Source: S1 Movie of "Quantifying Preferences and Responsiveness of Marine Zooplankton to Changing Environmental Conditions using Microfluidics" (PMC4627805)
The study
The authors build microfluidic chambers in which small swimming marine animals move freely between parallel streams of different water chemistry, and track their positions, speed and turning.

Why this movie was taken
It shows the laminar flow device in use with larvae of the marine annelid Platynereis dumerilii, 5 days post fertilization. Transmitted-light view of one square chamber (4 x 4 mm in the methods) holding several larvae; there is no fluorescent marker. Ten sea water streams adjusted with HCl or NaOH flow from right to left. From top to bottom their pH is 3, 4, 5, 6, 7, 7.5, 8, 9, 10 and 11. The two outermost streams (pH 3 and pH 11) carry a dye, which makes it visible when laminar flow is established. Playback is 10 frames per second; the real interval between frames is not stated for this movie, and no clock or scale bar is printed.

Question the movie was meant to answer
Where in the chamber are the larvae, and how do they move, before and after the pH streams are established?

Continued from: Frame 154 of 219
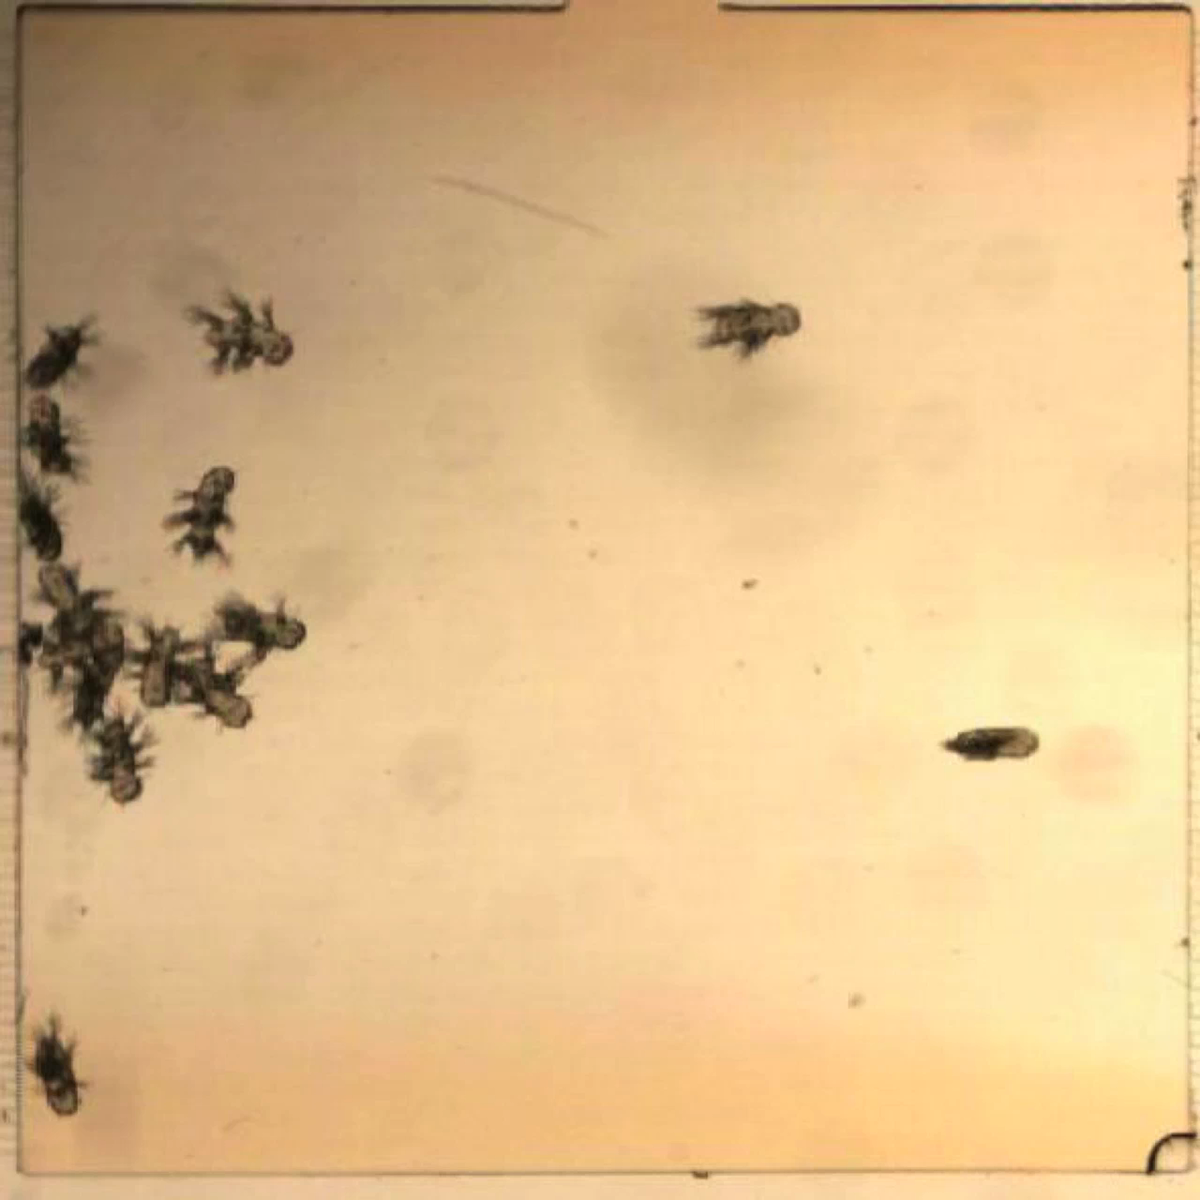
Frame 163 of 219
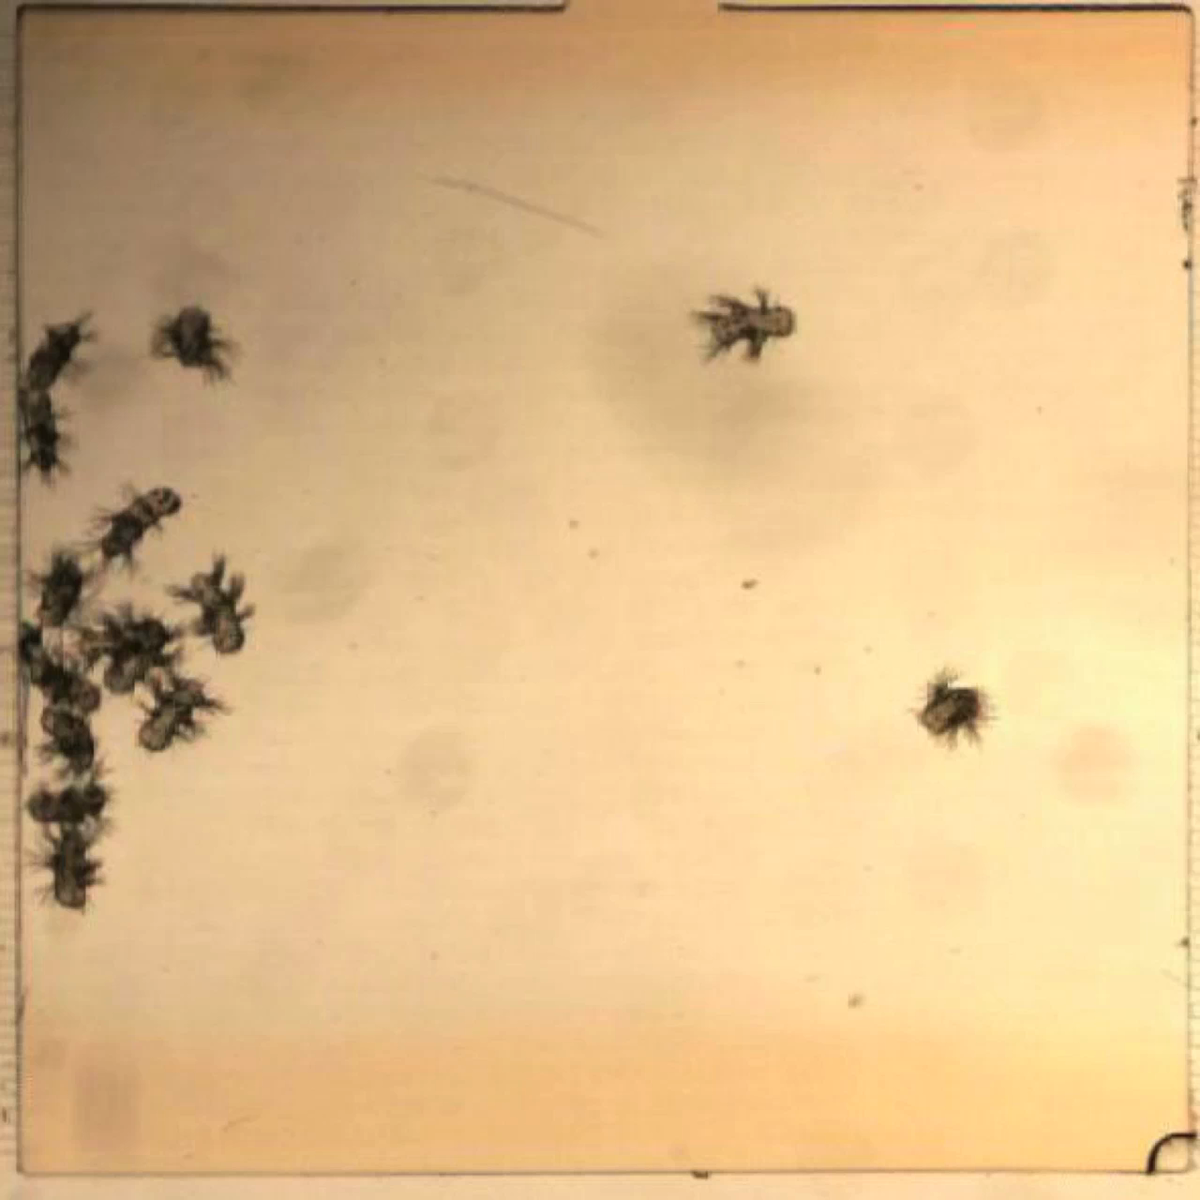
The last larva leaves the lower margin, so both dyed bands are now empty. It goes deeper to the wall first, bends and turns inward, probably with its trunk muscles, then quickly climbs the downstream side and reaches the group. The alkaline band itself has not changed for about a hundred frames, so nothing new in the water prompts this exit. It gives alkali avoidance only slight support: it is one animal, and several earlier ones lingered there.

Swimming gains remain short-lived. The group's leading larva folds its chaetae and dashes diagonally upward, then curls and splays beside the upper animal; soon only one of these two remains out there. Farther upstream, the folded larva stays put until it spreads its chaetae, then turns and slips back, as if its thrust falls or it lets go of a surface. The upper open-water larva still holds the same spot while splayed, so posture does not decide by itself whether a larva stays.

The group packs, then stretches down its wall. With the animals above it, it spans nominal pH 5 to 9, too broad to demonstrate a preference.

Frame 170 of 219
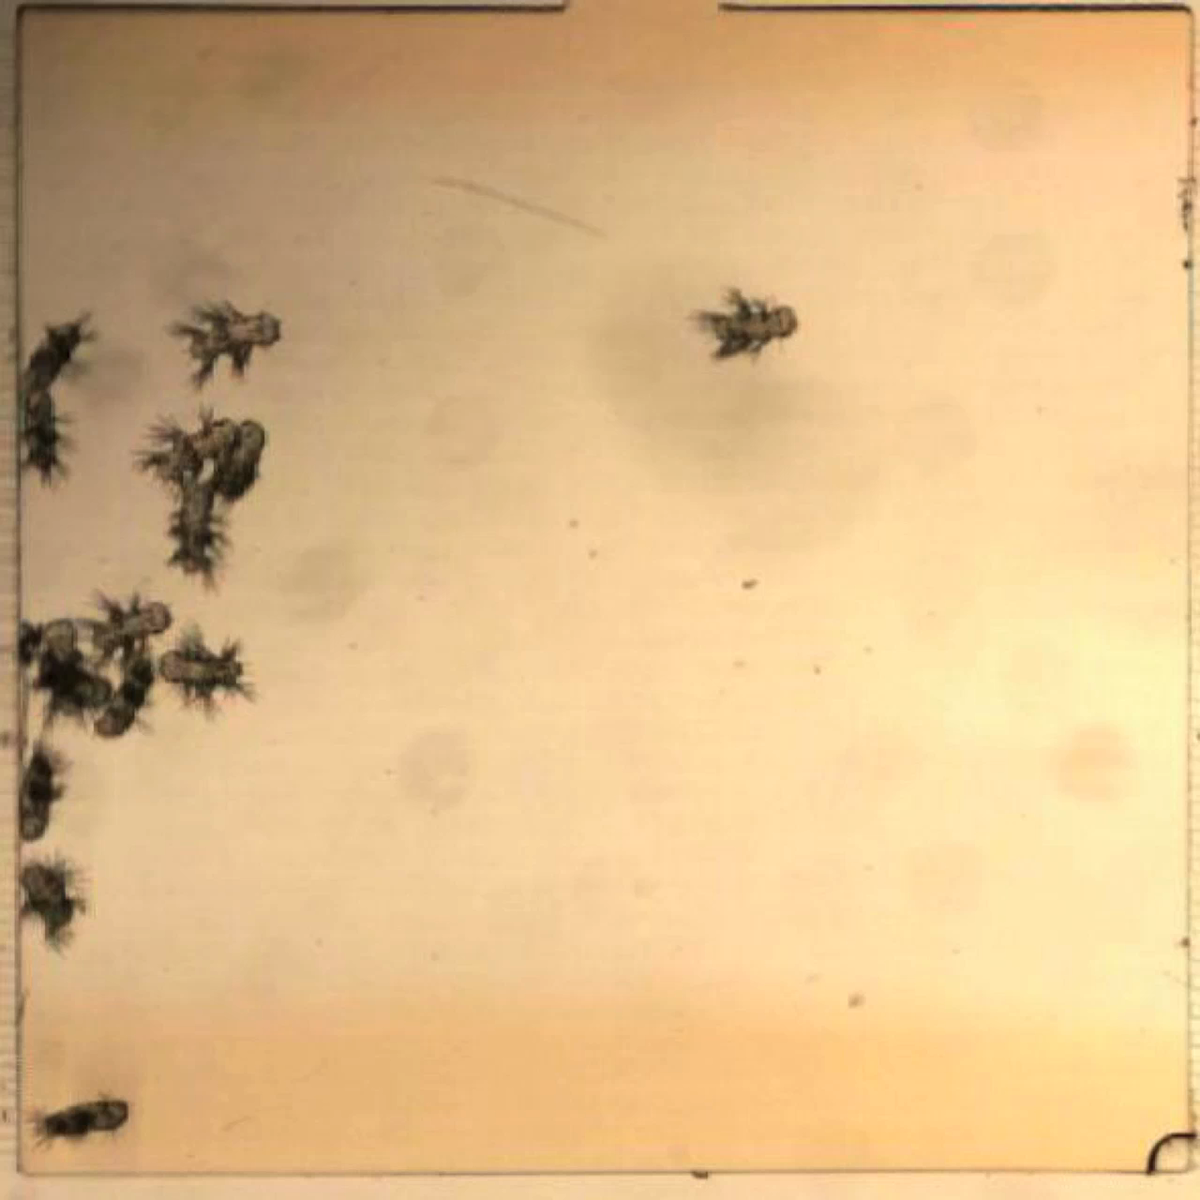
A larva swims back into the lower tint, undoing the small support I gave alkali avoidance when that margin emptied. The lowest wall animal dives head-down, reaches the lower wall, then turns upstream, folds its chaetae and stays there. This is nominally the pH 11 stream, and its dye is nearly as strong in that downstream corner as farther upstream, so the larva probably tolerates alkaline water at least briefly. Dye is only a proxy for pH, however.

The current still decides where weak swimmers end up. The larva near the upstream side slides across almost the whole chamber to the downstream wall, chaetae splayed and head mostly downward. Its uneven speed suggests varying ciliary thrust or local flow. Meanwhile the upper open-water larva hardly moves although its parapodia keep shifting, so it either matches the flow or, perhaps more likely, is holding on to a surface.

The mid-height group splits: one larva turns, folds briefly and climbs; another follows, and with an animal already above they form a touching trio. Contact or crowding could explain this as well as chemistry.

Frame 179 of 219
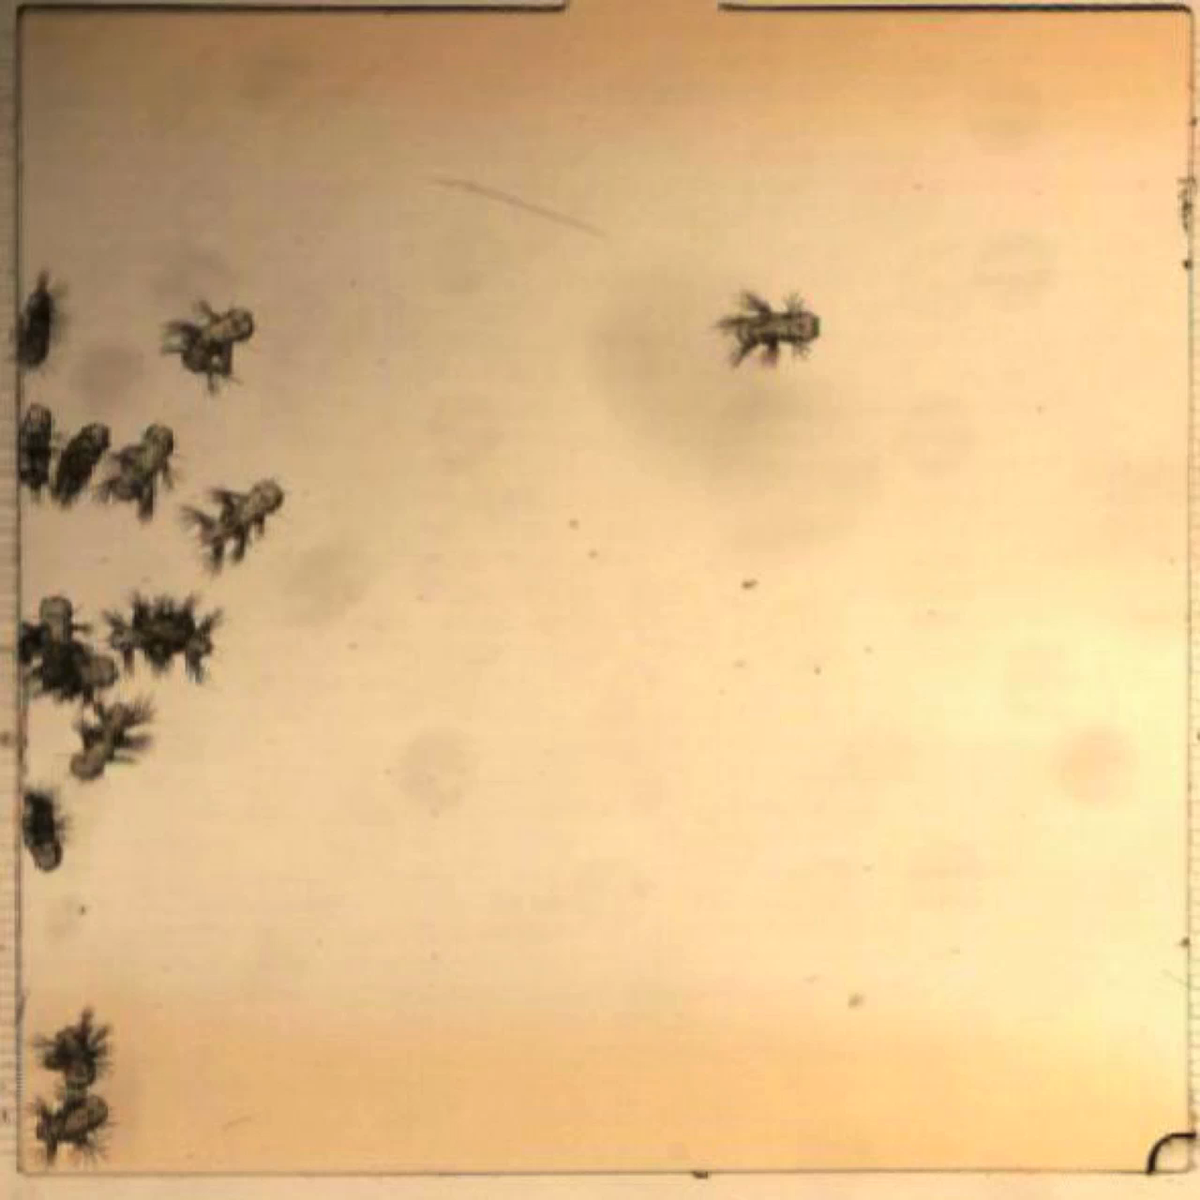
Two larvae now occupy the lower tint, so alkali avoidance loses more support. The first never leaves: it splays, backs toward the corner, folds briefly and splays again. A second comes down the wall and touches it, withdraws to just above the tint's edge, then re-enters and ends in contact. That withdrawal could be a brief chemical response or recoil from touch, but the return shows that neither keeps it out. The dye there is only slightly weaker than upstream, so cross-stream mixing has probably softened the alkali only modestly.

The touching trio breaks up by active swimming. One folds, heads toward the wall, turns and splays, then folds for a short upstream run, yet slips back to the wall animals still folded. Its partners stay in contact before separating: one edges upstream while the other slides downstream. Two mid-height larvae pack together, and a third turns head-down beside them. The upper open-water larva changes heading but keeps its place, then steps slightly upstream, as a swimmer or a clinging animal could.

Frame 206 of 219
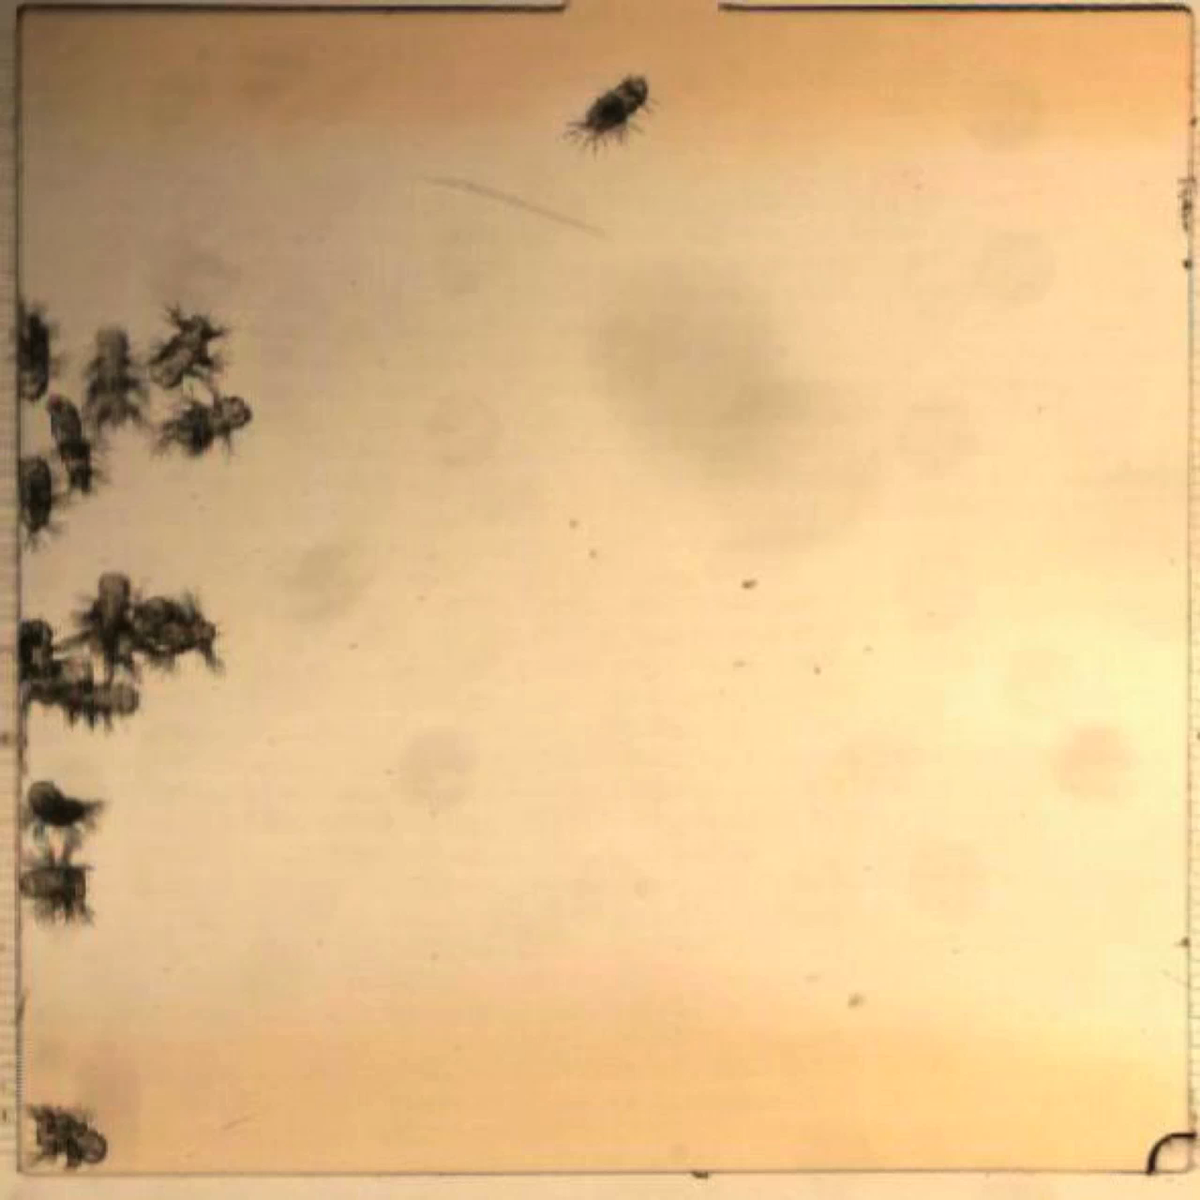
The larva that had long held station in upper open water now swims into the nominal pH 3 stream, so neither early acid avoidance nor steady station-holding describes it. It keeps its place while turning and drawing in its parapodia, then makes a fast late dash head-up, carried downstream as it crosses, and ends inside the tint with its head upward and upstream. This band now has a clearer edge, so the larva has probably met acid; whether it reacts is not yet visible.

Alkali again gives mixed responses. The paired corner larvae separate and reunite within the lower tint, then one climbs to the nearest wall animal while the other returns to the corner.

Near the downstream group, a larva turns sharply, folds and briefly holds station facing upstream before splaying beside an upper neighbour. The group loosely re-sorts but still spans nominal pH 5 to 9, so flow and contact remain as plausible as preference.

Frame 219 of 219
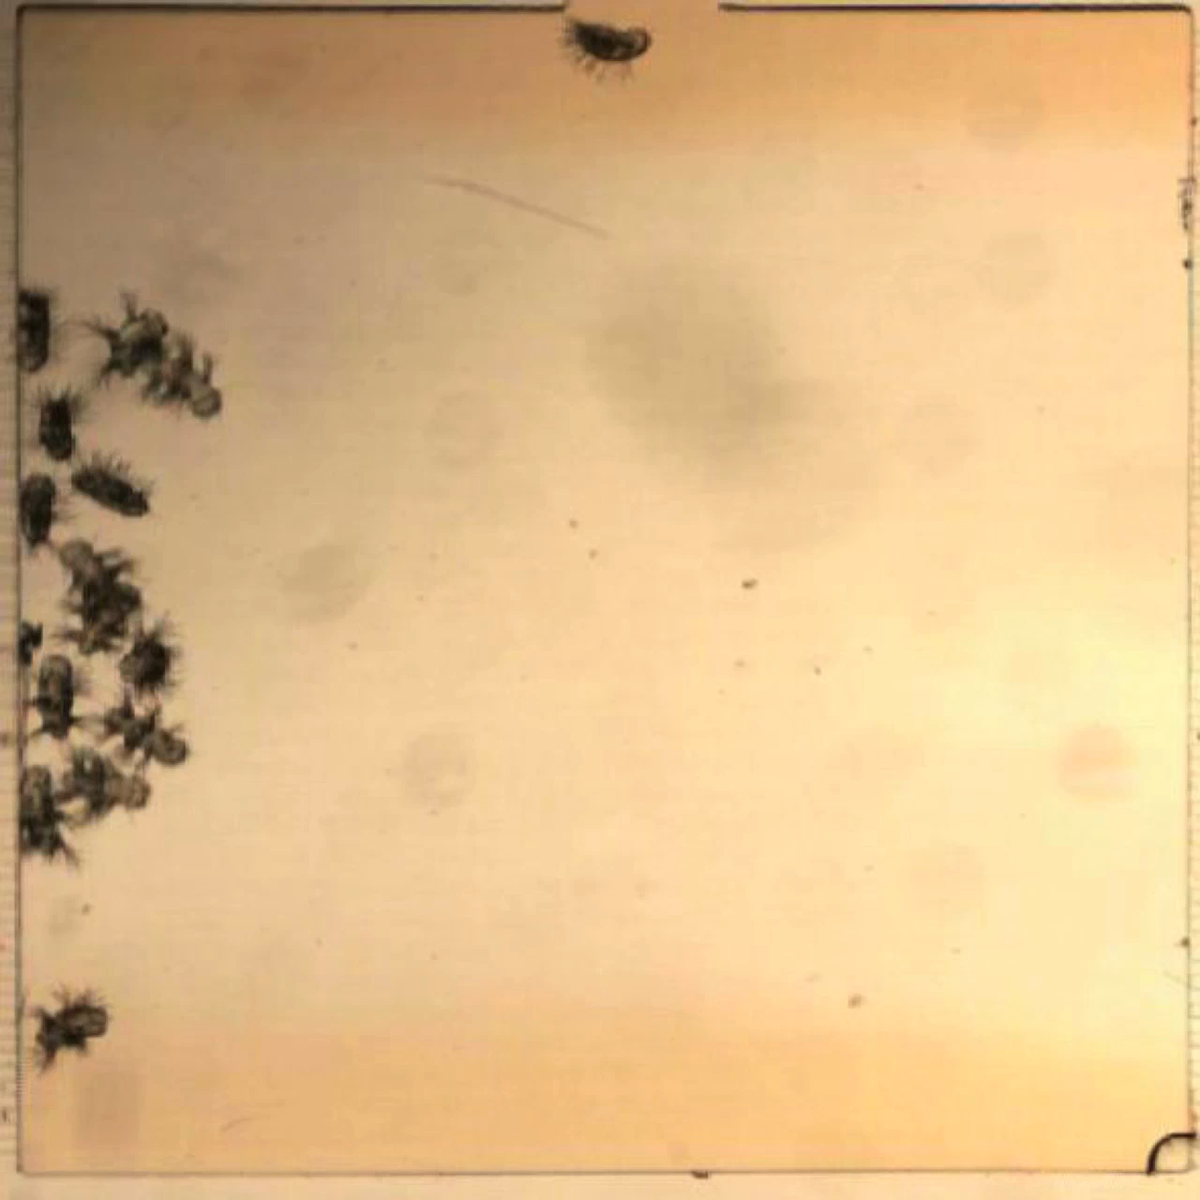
The larva that entered the nominal pH 3 stream stays there, so contact with this water does not make it retreat at once. It pushes head-first to the wall opening, slips partly out of view, then returns to the opening's edge with its head upstream, body curved and chaetae splayed. This could be wall exploration, a disordered response or use of sheltered water; exposure inside the opening is unknown.

At the lower margin, one larva dives to the tint's edge, turns sharply and climbs back into the group. The corner larva rises, sinks back, leaves, then ends at the edge facing upstream. Such turns allow mild alkali avoidance, but repeated re-entry weakens it.

The larva ahead of the group folds and gains ground, then turns and slips back, splaying on the way as thrust probably falls. The wall groups merge into a looser band, still spanning nominal pH 5 to 9. Most larvae finish outside the extremes, but flow and contact still confound preference.

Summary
About 15 *Platynereis* nectochaete larvae explore by alternating powered swimming with drift. In other work, ciliary bands supply thrust and trunk muscles bend the body; here larvae run with chaetae folded, turn with the trunk curved, and often slide downstream tail-first when splayed. At frame 1 most sit in the downstream corners or along the lower wall, with no dye visible. By frame 32 many have collected along the downstream wall while a thread drifts the same way, so flow probably carries them, although some run upstream. The two dyed streams arrive separately. Alkaline dye appears from about frame 14, reaches half strength near 32 and is steady from about 64. Acid dye enters from the upstream end at about 57, reaches the downstream side by about 69, and fluctuates before settling near 190. Between frames 69 and 70 the larvae inside the alkaline band fall from about six to about three. By 123 a mid-height downstream group faces mostly upstream, and by 154 it holds most larvae. Late visits continue: one larva enters the acid band by 131 and leaves by 135, others re-enter the alkaline band at 170–179, and one enters acid at 206 and is still there at 219. About a dozen finish downstream between nominal pH 5 and 9.

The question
Partly answered. Before the bands, larvae are in both downstream corners, along the lower wall and in open water (frame 1), then range widely (14–59). Afterwards most are along the downstream wall away from both dyed edges (154, 219), turning, staying in place or making short upstream runs. Overall motion between frames after 150 is roughly half its level before 90. Five or six larvae occupy the lower margin until 69, two or three from 70 to 110, and none to two after 150. That decline, beginning once the alkaline band is established, fits avoidance in the population, although six tolerated the band as it formed and individuals re-enter. The upper margin is almost unused, but it emptied before acid arrived. Neither result proves a preference for pH 8: inner streams are undyed, and flow and contact also gather larvae. Speeds cannot be given without the frame interval.

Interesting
1. Larvae tolerate the alkaline band while it forms, then about half leave within one frame (69–70). This could be a delayed response once alkali passes a threshold, or chance exploration. Moderate confidence. Swap the acid and alkaline sides, run dye-only controls, and map pH with an indicator.

2. One splayed larva stays within about a tenth of its body length, head upstream, from 144 to 176, and a folded one does much the same from 149 to 161. Thrust matched to flow is possible, but clinging or silk tethering may explain it better, since late nectochaetes live mostly on the bottom (PMC13641892) and six-day animals spin silk (PMC6223215). Moderate confidence. Film from the side, image the cilia, and stop the flow: a swimmer should advance while an attached animal stays.

3. Two larvae enter visible acid and behave differently: one leaves head-first after a few frames (131–135), the other, already contracted and turning before entry, remains at the wall opening (206–219). The second might tolerate acid, be impaired, or use sheltered water. Low confidence, from two animals. Track many entries, and test recovery after timed exposure.

